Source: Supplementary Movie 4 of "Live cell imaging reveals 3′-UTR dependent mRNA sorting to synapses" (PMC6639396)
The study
The authors use the MS2 system to film reporter mRNAs in living cultured rat hippocampal neurons, and test what the 3′-UTR of Rgs4 mRNA, neuronal activity and the RNA-binding protein Staufen2 do in dendritic mRNA transport.

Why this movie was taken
It is part of the basic description of how single mRNA granules behave in dendrites. A neuron at 15 days in vitro was co-transfected with the MS2+Rgs4 3′-UTR reporter (LacZ, MS2 stem-loops, Rgs4 3′-UTR) and tdMCP-GFP, a GFP-tagged coat protein that binds the stem-loops, so GFP spots report reporter mRNA granules. No drug treatment is mentioned. Single panel, one channel, shown in grey with signal dark on a light background; spinning disk microscope, 63x objective, about 15.3 frames per second. The printed clock runs from 0 to 29.923 s; playback is 2x real time. Scale bar 10 µm. The green arrowhead was added by the authors to mark a granule. Which end of the dendrite faces the cell body is not labelled.

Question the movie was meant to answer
How does the marked mRNA granule behave in the dendrite over time?

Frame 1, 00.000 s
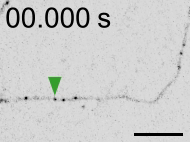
This hippocampal neuron carries a reporter mRNA along its dendrite as discrete ribonucleoprotein granules: the LacZ transcript with MS2 stem-loops and the Rgs4 3′-UTR, bound by tdMCP-GFP and presumably by the cell's own RNA-binding proteins. From other work, such granules are moved by kinesins and dynein along microtubules, which in dendrites have mixed polarity, so a granule can run either way, reverse, or pause. Pausing may reflect tethering or an even contest between motors. The purpose is to place mRNA near synapses, where it can be translated locally, and the 3′-UTR is thought to carry part of the address. The movie asks how one granule behaves over half a minute.

At the start, the dendrite holds several separate granules, with the marked one less than 2 µm from one neighbour and about 4 µm from the next, and another about 6 µm away on its other side. A few more sit beyond the bend. The marked granule looks somewhat fainter than these neighbours, perhaps because it has fewer reporter copies or lies slightly out of focus. The faint signal along the shaft is probably unbound or dispersed tdMCP-GFP, and it outlines the path available. One frame cannot show which granules are moving or anchored, and the direction of the cell body is unknown.

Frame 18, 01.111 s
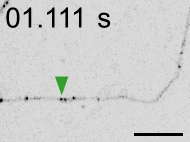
The marked granule is being carried along the dendrite toward the bend, probably by microtubule motors. It covers about 1.2 µm in 1.1 s, with a possible slowing midway and a faster stretch at the end. Sustained travel in one direction at about 1 µm/s fits kinesin or dynein better than diffusion of so large a particle. Which motor is acting cannot be told, because neither microtubule polarity nor the cell body's direction is known.

The shaft itself is not sliding, since the granule on its other side barely moves. The neighbour ahead holds still, then shifts about 0.3 µm the same way in the last 0.4 s, while the next one drifts about 0.4 µm the opposite way. Each granule therefore seems to be controlled separately within the same dendrite. The marked granule is now within 1 µm of its neighbour but still distinct. It now looks about as strong as that neighbour, so its earlier faintness is poor evidence for fewer reporter copies.

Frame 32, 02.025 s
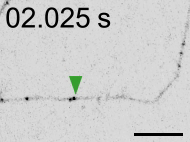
The marked granule keeps running toward the bend and speeds up, covering about 2.5 µm in 0.9 s compared with roughly 1 µm/s before. Such a fast, one-way run strengthens the case for motor transport, perhaps because more motors engage or a faster one takes over.

On the way it draws level with its first neighbour, and for a few tenths of a second the two form one strong spot that moves on, leaving nothing at the neighbour's old site. They then separate: one granule lags, about 1.3 µm beyond that site and still creeping toward the bend, while the other reaches the next granule, whose spot darkens as they overlap. The neighbour had already begun to move while the marked granule was still about 1 µm behind it, so it was probably drawn by its own motors; a brief push or shared ride once they met remains possible. Because the pair was unresolved, which granule continued is inferred from the authors' mark, and the two could have swapped roles. Nothing shows that they fused or exchanged mRNA.

The next granule and the one behind stay in place, so moving and stationary granules share this short stretch of dendrite.

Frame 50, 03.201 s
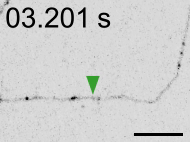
The marked granule passes the second neighbour without being captured and keeps running toward the bend, covering about 3.5 µm in 1.2 s, close to 3 µm/s. It emerges within 0.2 s, leaving two granules behind, so three are briefly resolved in a row. This argues against lasting fusion, although exchange of some mRNA or a swap of roles remains possible. The run stays steady, with no visible pause or reversal. That pace is at the fast end for dendritic mRNA granules: β-actin and Arc mRNA runs in hippocampal dendrites average 1.0-1.3 µm/s (PMC9804286, PMC10946522). It still fits motor transport along microtubules.

Of the two left behind, the second neighbour holds still, probably tethered or with its motors inactive or balanced. The first keeps creeping about 0.5 µm toward the bend, more and more slowly, until the two almost merge into one elongated spot. It therefore seems to be losing motor drive or meeting resistance rather than being fixed from the start.

The running granule weakens and is barely detectable at the end, when the mark provides most of its position. Defocus or motion blur probably explains this better than loss of mRNA.

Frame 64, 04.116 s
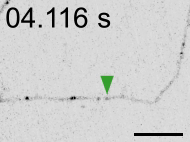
The marked granule keeps running toward the bend, covering nearly 3 µm in 0.9 s at a steady pace of just over 3 µm/s, with no pause or reversal. Along the way it passes a third granule, a faint one that stays in place. The runner can hardly be told apart from it while they overlap, then reappears as a weak separate spot about 1.7 µm beyond. Its return favours the earlier reading of defocus or blur over loss of its mRNA, although the authors' mark still carries much of the tracking.

The two granules left behind barely move and can again just be resolved as a pair, so they had not fused. They and the faint one are probably held in place or lack net motor drive.

Beyond the bend, the nearest granule, which had barely drifted until now, suddenly runs away from the bend at about 4 µm/s. It covers at least 1.3 µm in 0.3 s and fades while still about 1 µm short of the next granule. If this is the same dendrite, it heads the same way as the marked granule, and it shows that a resting granule can reach full running speed within a tenth of a second or so.

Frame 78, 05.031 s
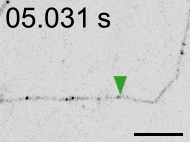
The marked granule keeps running toward the bend at a nearly constant pace, about 2.6 µm in 0.9 s (just under 3 µm/s), with no pause or reversal. It regains a strong, compact signal for about half a second, then fades again. That recovery makes earlier loss of its mRNA unlikely and fits the granule moving in and out of focus as it travels, probably along a microtubule track that changes depth.

Behind it, the close pair separates. The member farther from the bend, apparently the first neighbour that had crept toward the bend, turns and moves about 1 µm away from it, opposite to the marked granule and at roughly 40% of its speed, while its partner shifts only about 0.2 µm. So this granule was not permanently tethered, and it too can be drawn both ways. Opposite runs in the same shaft fit motors of opposite polarity, or one motor type on mixed-polarity microtubules; the movie cannot separate these. The rearmost strong granule and the faint one hold still, so the shaft is not stretching.

Beyond the bend, the granule that had just started running appears to reach the next one within 0.1 s: a faint trace leads into that spot, which then becomes about a quarter stronger and stays so. Two granules probably now rest at one site, unresolved; fusion cannot be judged.

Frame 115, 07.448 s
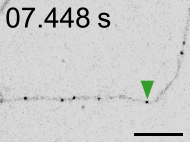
The marked granule keeps running toward the bend, covering about 5.5 µm in 2.4 s without a visible pause or reversal. Its average has eased to about 2.3 µm/s, perhaps through changing motor engagement or more drag along the shaft. It ends about 2 µm short of the bend as a strong, compact spot. The stationary faint granule also strengthens without moving, so improved focus probably explains both better than added mRNA.

The retreating member of the former pair moves roughly another 1.5 µm away from the bend, stalls for a little over half a second, then steps back about 0.6 µm. If it is the first neighbour, this is its second reversal, after an advance toward the bend and then a retreat. That suggests that opposing motors share the granule, or that it switches between microtubules of mixed polarity; brief tethering or slack could add to it. Its partner stays almost still, and the rearmost granule only steps about 0.4 µm away from the bend. One dendrite thus holds a persistent runner, a reversing granule and nearly fixed ones.

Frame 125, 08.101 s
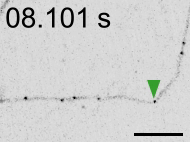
The marked granule reaches the bend still under apparent motor drive, covering about 1.6 µm in 0.65 s (roughly 2.5 µm/s) without reversing. It runs at about 3 µm/s for the first half of this interval, then at under 2 µm/s as it enters the curve. The late slowing covers only about half a micrometre, so it is tentative. Motors may meet more drag or switch tracks where microtubules curve, or crowding may hinder them. The granule stays strong and compact, so its mRNA cargo appears to remain together and in focus.

The other granules hold their positions: the rearmost one, the former pair, the faint one and the two beyond the bend, which remain about 2 µm apart. The granule that had just reversed has therefore come to rest, as if retethered or held by balanced motors. The dendrite itself is not shifting, so the marked granule's advance is its own movement along the shaft.

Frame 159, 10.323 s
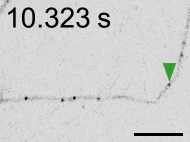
The marked granule rounds the bend and enters the next stretch of dendrite, so the turn slows its transport without stopping or reversing it. The earlier tentative slowing now holds up: the granule creeps at about 0.7 µm/s in the tightest part of the curve, then recovers to about 3 µm/s once past it. Its motors probably met drag or crowding there, or the granule changed microtubules, and the rapid recovery suggests that they stayed engaged. In the last 0.4 s it slows again to just over 1 µm/s, now on a straighter stretch, so curvature cannot be the only cause of its speed changes.

The granule weakens at the end together with the two beyond the bend, which points to this part of the dendrite leaving focus rather than mRNA loss. Of those two, the nearer drifts about 0.4 µm toward the bend while its partner stays put. The granules left behind remain stationary.

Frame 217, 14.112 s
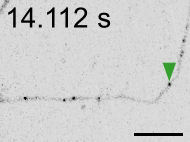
The marked granule has stopped: after a run of more than 20 µm, it stays within about 0.2 µm of one spot for 3.8 s in the dendrite just past the bend. The slowing to about 1 µm/s noted earlier now looks like the start of this pause. For a granule that was running at 2-3 µm/s, so steady a position suggests that it is held, perhaps by tethering to actin or a nearby synapse, by balanced motors, or by an obstacle on the microtubule. No synaptic marker is present, so delivery to a synapse cannot be claimed. Its signal becomes strong and compact again, supporting defocus over mRNA loss.

The granule that reversed earlier creeps about 0.5 µm toward the bend over the first 2 s, then stays near there, while its partner hardly moves. This slow, limited shift could be weak motor drive or movement on a loose tether. Beyond the bend, the farther granule shifts about 0.5 µm away only in the last 0.7 s, too brief to call a run.

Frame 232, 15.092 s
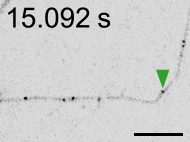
The marked granule ends its pause by reversing: after barely moving for another 0.3 s, it runs back toward the bend along the stretch it had just entered. It covers about 1.8 µm in the last 0.65 s and reaches roughly 3 µm/s, close to its outward pace. The pause was therefore a reversible hold, not final delivery. Opposing motors may share the granule, with control passing from one set to the other, or the granule may have switched to a microtubule of opposite polarity. An obstacle that blocked forward travel could have triggered either change. The granule stays compact, so its mRNA cargo appears intact.

Farther along, a granule moves about 1.5 µm away from the bend, opposite to the marked one, and stops about 0.9 µm from the farther granule. It leaves a second spot, dimmer than the original, at its starting site. This fits the earlier arrival of a running granule at that site near 4 s: two granules probably rested there for about 10 s without fusing, and one now leaves. The granules before the bend hold still, which rules out shaft sliding.

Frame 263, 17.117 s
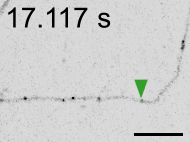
The marked granule keeps running back, passing the tight bend again and entering the stretch it came from: about 5.4 µm in 2.0 s, with no pause or second reversal. So the reversal is a sustained return run, not a brief recoil from the hold. Its pace falls from about 3 to just under 2 µm/s in the curve, then recovers to about 3 µm/s. Because the bend slows this granule in both directions, the cause is probably local, such as drag, crowding or microtubule layout. The granule weakens at the end, as it did near here before, which again suggests defocus.

Past the bend, the faint spot left behind strengthens and moves about 1.5 µm away from the bend, mostly in the last 0.7 s, joining the other two in a tight row. This supports the earlier reading that two granules shared that site. They might meet a shared barrier or anchoring site there. Granules before the bend stay put.

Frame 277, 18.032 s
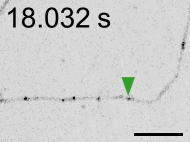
The marked granule keeps running back along the straight stretch before the bend, covering about 2.5 µm in 0.9 s (just under 3 µm/s) with no visible pause or second reversal. The return run now totals nearly 10 µm, so the motors driving it hold control for seconds. Its pace matches the outward one on this part of the shaft. That would fit one motor type using microtubules of opposite polarity, but kinesin and dynein of similar speed would look the same. The granule is weak for much of the interval, when the authors' mark carries much of the tracking, then strengthens near the end. This again favours defocus over mRNA loss.

The granules ahead of it shift by no more than about 0.2 µm, and the faint stationary one now lies about 6 µm along its path. Beyond the bend, the row stays at the same site but its members shuffle within about 1.5 µm: the last arrival reaches the middle granule, the two briefly share one strong spot, and then a weaker spot sits on the bend side while the rest pack closer. The arrival may have recoiled, or it may have passed the middle granule. The members are therefore loosely held rather than fixed, and nothing shows that they have fused.

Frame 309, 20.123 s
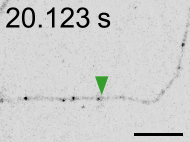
The marked granule continues its return run away from the bend, covering about 5.5 µm in 2.1 s without a visible pause or second reversal. Its pace eases from about 3 to roughly 2.5 µm/s, so its motors apparently keep control for more than 15 µm of return travel. It is compact through the first second, then fades. By the end it can hardly be told apart from the shaft, and the authors' mark places it about 0.6 µm short of the faint stationary granule. It faded on this same stretch on the way out, so defocus remains the likeliest reason. The granules ahead stay within about 0.1 µm.

Beyond the bend, one granule leaves the bend side of the row and runs about 4 µm back toward the bend, at first at about 2.5 µm/s, then more slowly and unevenly. This weakens the idea of a firm shared anchor: at least this member was held only briefly, and the row's granules had not all fused. Because the row had just shuffled while unresolved, the leaver may be the last arrival, reversing after a pause as the marked granule did, or the middle granule released after several seconds at rest.

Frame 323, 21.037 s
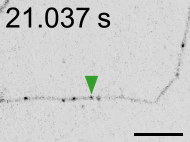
The marked granule passes the faint stationary granule on its way back, as it did on the outward run, and is not captured. It covers about 2 µm in 0.9 s (2.2 µm/s on average). The two overlap for about half a second, then separate, and the marked granule ends as a small distinct spot about 1.4 µm beyond. Its reappearance again fits defocus rather than loss of mRNA. A swap of roles during the overlap cannot be excluded, but the near-constant pace through it makes one runner the simplest reading. The stationary granule is therefore not a firm obstacle in either direction, perhaps because it sits on another microtubule or beside the track. The marked granule seems to slow in the last 0.13 s, too briefly to call a pause.

Beyond the bend, the granule that left the row keeps moving toward the bend, about 1.5 µm at roughly 1.6 µm/s, so its departure is a sustained run. The remaining row and the granules ahead of the marked one hold still.

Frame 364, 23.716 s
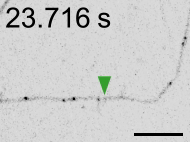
The marked granule stops and then reverses a second time, so its return run of about 17 µm was no more final than its outward one. The slowing at the end of the last interval was the start of this pause: the granule holds within about 0.15 µm for some 2.1 s, then heads back toward the bend, covering about 2.7 µm in the last 0.6 s and passing the faint stationary granule again. Repeated run-pause-reverse behaviour suggests that opposing motors stay available on one granule, with brief holding preceding each switch, although a change of microtubule remains possible. It is barely detectable at the end, so the final position and the apparent pace of 4-5 µm/s, faster than its first runs, rest partly on the authors' mark.

Beyond the bend, the granule running back stops after about 2.5 µm more, within about 0.2 µm of where the marked granule held before its first reversal. The marked one left that place some 8 s earlier, so the site itself may slow or hold passing granules, for example through a local anchor or a microtubule end; two stops could also coincide by chance. One member of the row moves about 1.5 µm away from the bend, leaving another behind, so these two had not fused. The granules before the bend stay still.

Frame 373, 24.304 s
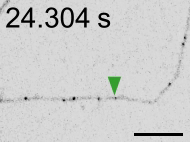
The marked granule continues its second run toward the bend, covering about 2 µm in 0.6 s, or roughly 3.5 µm/s, similar to or slightly faster than its first outward pace here. It is now visible as a weak but distinct spot about 3.4 µm past the faint stationary granule, which remains in place. The second reversal and passage therefore no longer rest largely on the authors' mark. This is directed movement rather than a recoil from the hold, so the motors that drove the first outward trip, or others with similar speed, have probably regained control. The granule barely advances in the last 0.13 s, too briefly to call a pause.

The granules before the bend hold still, as do the close pair beyond it. The granule that had run back toward the bend shifts by no more than about 0.2 µm, so its stop persists for now. The shaft is not carrying the marked granule along.

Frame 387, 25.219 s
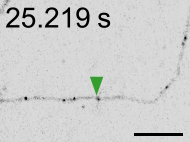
The marked granule reverses a third time and heads away from the bend again, so its second outward run lasted only a few micrometres. The brief stall at the end of the last interval was probably this turnaround. Unlike the earlier switches, which followed holds of about 2-4 s, this one takes a few tenths of a second at most, so a long hold is not needed for control to pass between opposing motors or for the granule to change microtubule. It moves about 1.5 µm in 0.3 s as a weak, distinct spot, then fades. The authors' mark carries it on at about 4 µm/s to the faint stationary granule, whose spot strengthens as the two apparently overlap; capture or passage cannot yet be judged.

Beyond the bend, the granule that had stopped moves another 0.9 µm or so toward the bend in short steps, so its stop was also only a pause. The close pair and the other granules before the bend stay in place.

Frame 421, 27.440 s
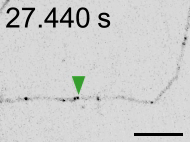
The marked granule passes the faint stationary granule a fourth time, so it was not captured, and continues away from the bend. It covers a little over 4 µm in 1.1 s, about 4 µm/s, clearly faster than its first two runs. It then stops abruptly at the nearer member of the former pair: the two merge into one spot for about 0.1 s, then the marked granule settles about 0.6 µm away and stays there for the last second, still a separate compact spot. This hold lies almost 3 µm beyond its previous one on this side, so its stops are not fixed to one site. The neighbour may obstruct or share an anchor with it, but the granule has passed neighbours freely before, so a motor stall is equally plausible.

Meanwhile the granule from beyond the bend rounds it at 3.5-4 µm/s, travels up to 2 µm past, then turns back about 1 µm within 0.4 s. Because it did not slow in the curve, the bend is not a general source of drag; the marked granule's slowing there may reflect its own track or motors. Bidirectional running is thus not unique to the marked granule. The others stay put.

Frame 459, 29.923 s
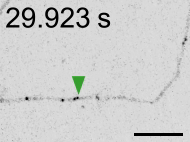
The marked granule is held for the rest of the recording, staying within about 0.1 µm of its stopping place for another 2.5 s, or about 3.5 s in all. It remains a separate spot beside its neighbour, so they have not visibly fused. Its earlier pauses lasted up to 4 s and then gave way to runs, so this cannot be called final anchoring. After roughly 55 µm of travel it rests only about 5 µm from its start, which fits repeated back-and-forth sampling of the dendrite. Opposing motors or mixed microtubules remain possible causes, and no synaptic marker shows what it might be sampling for.

The other mobile granule re-enters the stretch beyond the bend at about 4 µm/s and, after about 3 µm, stops too. It stays within about 0.3 µm for the last 1.7 s, some 2 µm short of its previous hold, while its signal weakens, probably through defocus. In a separate process at the edge of the field, another granule briefly travels through at about 2 µm/s. The remaining granules hold still, so mobile and stationary mRNAs coexist to the end.

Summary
This dendrite carries reporter mRNA in separate granules, each apparently controlled on its own. The marked granule runs toward the bend from the start, speeds up to about 3 µm/s after 1 s, passes three neighbours, and slows in the bend at about 8-9 s. It holds from about 10.3 to 14.4 s, then runs back about 17 µm and pauses from about 21 to 23 s. A second run toward the bend lasts until about 24.3 s. A quick reversal follows, then a hold from about 26.4 s to the end, about 5 µm from its start. Most granules before the bend stay nearly still, but the first neighbour creeps toward the bend until about 4 s, retreats, and steps back at about 6.6 s. Beyond the bend, one granule starts abruptly at 3.7 s and joins another. Granules gather in a row near 17 s, and one later leaves, rounds the bend, turns and stops. The fast, sustained runs fit motors on microtubules, and other work names kinesins and dynein. The movie does not identify the motors, what holds granules still, or which way the cell body lies.

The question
The marked granule moves in both directions, alternating fast runs with holds and reversing three times. Frames at 0 and 5.031 s show the outward run, 10.323-14.112 s the first hold, 15.092-21.037 s the return, 23.716-25.219 s two more reversals, and 27.440-29.923 s the last hold. After roughly 55 µm of travel, its net displacement is only about 5 µm. The movie answers the question clearly for this granule over 30 s. Its identity is less secure where it overlaps neighbours or fades and the authors' mark carries the tracking. It fades beside the faint stationary granule on all four passes, which points to the depth of the shaft there rather than loss of mRNA. One granule cannot show how common this behaviour is, whether it is biased toward or away from the cell body, or whether it delivers mRNA to synapses.

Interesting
First, the marked granule slows in the bend in both directions (8-10 s and 15-17 s), but another rounds it at about 4 µm/s near 26-27 s. Separate microtubule tracks or different motor sets could explain this; in dendrites, microtubules of opposite orientation form separate bundles (PMC5746200). The contrast is visible, but it rests on two granules. Tracking many granules with labelled microtubules would test it.

Second, two reversals follow holds of about 2-4 s, while the third takes a few tenths of a second at most. Each return matches the outward run before it in speed, about 3 µm/s for the first two runs and about 4 µm/s or more for the last two. Holding and switching direction may be separate steps. A companion movie of the same reporter also shows a turnaround within about a second. Confidence is moderate, because the third reversal occurs while the granule is faint. Acute kinesin or dynein inhibition, plus microtubule polarity markers, could separate motor switching from track switching.

Third, some places seem to hold more than one granule. The second mobile granule stops at about 22 s within 0.2 µm of where the marked one had held until 14.4 s, and then also moves on. Farther along, two granules share one spot from about 4 to 14 s and later join a loose row. These could be holding sites or microtubule ends, or chance. Confidence is low to moderate. Synaptic, actin and microtubule markers, and two-colour reporters to check mRNA exchange, would help.

